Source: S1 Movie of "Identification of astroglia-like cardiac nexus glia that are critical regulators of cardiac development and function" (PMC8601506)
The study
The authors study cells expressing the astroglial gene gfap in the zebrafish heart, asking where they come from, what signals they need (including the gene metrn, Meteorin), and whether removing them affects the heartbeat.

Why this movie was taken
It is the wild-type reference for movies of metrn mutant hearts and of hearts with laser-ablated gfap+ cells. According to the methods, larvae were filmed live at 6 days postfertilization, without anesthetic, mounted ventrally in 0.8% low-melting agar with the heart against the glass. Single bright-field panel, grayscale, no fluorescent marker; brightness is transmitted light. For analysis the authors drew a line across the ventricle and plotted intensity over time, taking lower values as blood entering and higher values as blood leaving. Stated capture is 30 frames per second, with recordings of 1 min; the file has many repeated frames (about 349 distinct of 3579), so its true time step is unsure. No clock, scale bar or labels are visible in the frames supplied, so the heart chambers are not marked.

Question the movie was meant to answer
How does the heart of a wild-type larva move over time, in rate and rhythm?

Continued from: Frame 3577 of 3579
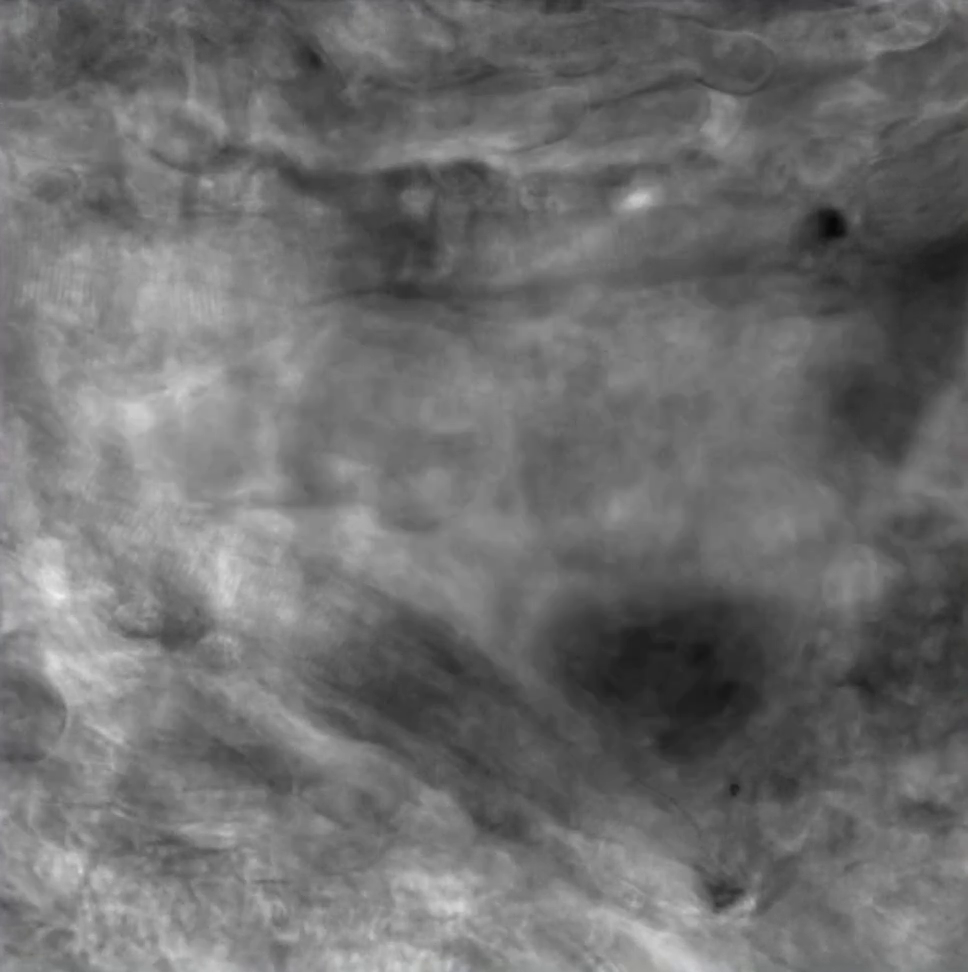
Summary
The larval heart is two pumps in series: a probable atrium collects venous blood, passes it to the trabeculated ventricle, then refills while the ventricle ejects. Haemoglobin makes blood dark here, so the exchange shows without a label. By frame 25 the atrial pool had paled and lost its edge as the central compartment darkened. Full cycles then returned throughout: the atrium was a dense, sharply bounded pool at frames 617, 1225, 2433 and 3577, with the ventricle expanding toward the emptying atrium between these fillings, its layered border probably myocardium. The unanesthetized larva made about 30 brief body movements (for example frames 361, 1093, 1525 and 2329), each usually lasting one distinct image, and pumping resumed after every one. The atrium's filled size and darkness stayed constant, so there was no progressive dilation and no arrest. Chamber names are inferred from this reciprocal filling and from the ventricle's coarse texture. If the file lasts the stated minute, frames 1225 and 2433 fall near 20 and 41 seconds.

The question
This movie answers largely for rhythm and partly for rate. Atrium and ventricle alternate in every stretch, and the 349 distinct images, placed by phase, rebuild one smooth beat. The phase drifts slowly, by less than about 2% in rate, with no abrupt step as large as a fifth of a beat. A missing beat would leave images out of place; the only clearly misplaced ones are those blurred by body movement. The rhythm is therefore steady at this resolution, assuming evenly spaced images. About 5.8 distinct images per second leave two possible rates: roughly 2.6 (160 per minute) or 3.2 (190 per minute). Other control larvae at 5 to 7 days average about 190 (PMC11413934), while a general zebrafish range is given as 120 to 180 (PMC8533103), so neither is excluded. Uneven stripes in the kymograph are aliasing of this regular beat. Small beat-to-beat variation is not resolved, and one wild-type larva alone cannot show what mutation or ablation changes.

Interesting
1. The smaller dark area darkens in step with the ventricle (correlation about 0.9 or higher between movements) and pales as the ventricle empties. This might be venous blood held back, or pushed back, during atrial contraction. Confidence in the relation is high, but in that cause low, because tissue displaced by the swelling ventricle could do the same. Fast imaging of labelled red cells and endothelium would show flow direction.

2. The atrium stays somewhat dark when palest, suggesting it retains blood after contraction. Confidence is low to moderate, because out-of-focus blood would look similar. Gated light-sheet volumes would measure emptied fraction.

3. The body movements recur about every 1 to 3 seconds, with one quiet spell of over 5 seconds, yet the beat keeps its phase through them. They may be irregular jaw or breathing movements, since larval zebrafish breathe infrequently and irregularly (PMC9923008); confidence in their cause is low to moderate. Any linked change in heart rate is too small to see here. They also darken the atrial region, so a plain intensity trace could mistake them for irregular beats. Recording jaw movement and heartbeat together at high speed, with and without autonomic blockers, would test for a reflex.

